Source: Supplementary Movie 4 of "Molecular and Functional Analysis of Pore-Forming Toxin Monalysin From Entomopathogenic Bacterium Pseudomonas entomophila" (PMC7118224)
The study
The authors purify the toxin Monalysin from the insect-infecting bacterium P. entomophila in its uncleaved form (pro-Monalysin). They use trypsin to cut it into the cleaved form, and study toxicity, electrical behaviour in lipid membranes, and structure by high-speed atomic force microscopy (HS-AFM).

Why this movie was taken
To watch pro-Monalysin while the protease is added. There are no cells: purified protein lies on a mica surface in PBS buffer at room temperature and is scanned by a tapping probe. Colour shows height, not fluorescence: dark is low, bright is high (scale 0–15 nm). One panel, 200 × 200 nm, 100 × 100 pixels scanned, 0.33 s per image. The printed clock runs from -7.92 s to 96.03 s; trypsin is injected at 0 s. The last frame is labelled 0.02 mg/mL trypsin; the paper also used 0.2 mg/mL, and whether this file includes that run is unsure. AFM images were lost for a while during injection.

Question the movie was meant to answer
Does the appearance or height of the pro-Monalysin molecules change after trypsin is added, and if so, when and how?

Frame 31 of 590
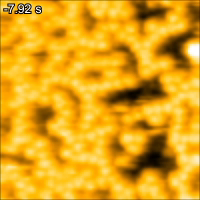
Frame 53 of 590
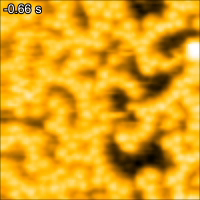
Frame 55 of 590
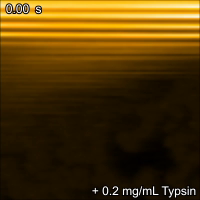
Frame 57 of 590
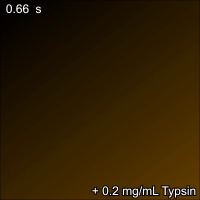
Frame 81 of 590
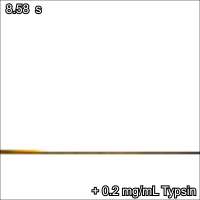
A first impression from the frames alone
Deep gap floors become part of a continuous granular carpet. Seen: gaps are near the bottom of the scale with no clear granules before trypsin and still dark at frame 135. By 153-155 the floor is granular, still darkest in places, and by 169-215 it is an almost unbroken carpet 2-3 nm high that shows no outline of the former gaps. If each 18-mer simply left its lower disc behind, old gaps should persist as holes. Inference: released discs may re-adsorb in vacancies, or remaining discs may spread sideways. A height-reference shift, poor probe access to narrow pits, or trypsin adsorbed on mica are alternatives.

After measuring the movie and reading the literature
Split toxin discs end as one carpet
In both trypsin runs the tall two-disc toxin particles give way to a continuous low granular layer with no visible outline of the earlier gaps, but the first run shows no measurable rise of the gap floor, so filling of empty holes is not shown.

Pro-Monalysin is two discs stacked face to face. On mica it forms a crowded layer about 14 nm high with irregular gaps. Trypsin separates the discs, and both runs in this movie end as a low granular layer. The first reader saw no trace of the old gaps in it and asked whether released discs had filled them.

The result against filling comes first. In the 0.2 mg/mL run the reader described, the floor did not measurably rise. Measured down from the tower tops at equal distance from the wall, old gap floor lay 10.76 nm below and later carpet 10.81 nm below. The 2-3 nm on the colour scale is not a height above mica, since images were flattened and the closed carpet leaves no visible mica. Narrow pits are hard to probe, so bare mica and unresolved discs would look alike; gap floors without trypsin already show low patches.

The carpet itself is real, in 2 of 2 trypsin runs, with few pits in the 0.2 run.

The slower run gives a hint of levelling in 1 of 2 old gaps followed. That gap was 0.9 nm deeper than newly exposed floor, then level as neighbouring towers converted; the other did not change in step. But the first had been equally shallow earlier, a second tracker still found it lower, and 1 nm is far below a 5 nm disc. With hard tapping and no trypsin a disc floor also appears, beside an old gap that stayed deeper as long as I tracked it. Trypsin coating is therefore not needed for a granular carpet, but closure is not shown there.

The reader assumed that holes stay put. The authors report rapidly moving active discs in this buffer, and outlines shift in the 0.02 run. Yet before trypsin in the 0.2 run overlap hardly fell (0.55 to 0.47), and voids in the Movie 6 carpet stayed open. Surface mobility is thus a reasonable but untested cause. Carpet granules outnumber towers in 4 of 4 filter settings, which permits recapture of upper discs, but towers are harder to resolve.

Conversion and mobility are in the paper; I found no discussion of the gaps. Proteasome double rings splitting on mica are the closest other case. I judge the lost outlines ordinary: surface mobility or tip and height-reference effects, which these data cannot separate. A trypsin-only mica control and absolute mica height would decide.

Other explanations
1. Tip access and height reference, about 35%. For: gap half-width rarely exceeds 13 nm, apparent depth depends strongly on wall distance (7.5 to 10.8 nm), and matched depth is unchanged in the 0.2 run, so discs may already have lain unresolved in gaps. Low patches are seen in gap floors without trypsin in Movie 1, Figure 4C and the wide gap of Movie 5b. Against: some old gaps look deeper than adjacent exposed floor in the 0.02 run and Movie 5c; a widening pit should look deeper, not shallower.
2. Re-adsorption of released upper discs as the main source, about 12%. For: each split frees a disc and gaps are only about 10% of the field; carpet counts exceed tower counts in 4 of 4 settings, and exceed the pre-made active carpet of Movie 6 (55.1 against 68.9 and 75.0). Against: the 2 followed gaps did not close together; tower counts are biased low.
3. Trypsin on mica as the main cause, under 5%. Against: a similar carpet forms without trypsin in Movie 5c,d; granule spacing is 8-10 nm, near Movie 6 measured alike (9.9-10.6 nm). No trypsin-only control exists, so trypsin between discs is not excluded.
4. Tapping force splitting particles: the authors argue against it with Movie 5; it does not explain gap closure.

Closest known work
Nearest: PMC7118224 (source, opened): the same conversion and mobile discs; it does not analyse gaps. Next: PMC5684232 (opened): high-speed AFM of proteasome alpha7 double rings splitting into single rings on treated mica, and dissociating and reassembling on bare mica, which the authors attribute to diffusion limited to the surface. Same: stacked rings splitting and staying on mica. Different: no protease, no close-packed layer, no gaps. PMC3182943 (opened): trypsin cleavage and about 18-mer size; no surface dynamics in the passages read. Left as new: only that old-gap outlines are absent from the final carpet in 2 of 2 runs; a cause is not shown.

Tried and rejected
Not run or not possible: a trypsin-only mica control and a flow wash (need new experiments); absolute mica height (none visible once the carpet closes); registration of old gaps across injection in the 0.2 run (images lost, field changed between frames 53 and 135); single-disc tracking in the carpet (not attempted; call limit). Replaced: colour sum by linear green channel. No sharp lattice peak in the power spectrum. First void-fraction run invalid because peak finding altered the array, redone; Movie 6 void fractions at frames 100-220 unused because debris raised the granule-top estimate to 5.9 nm, and Movie 4 frames 171 and 540 unused for a like reason. Minimum-seeking tracker biased. Finest-filter counts (90-102 per 10^4 nm2) may split discs. Searches 35 and 36 found no follow-up on this point.

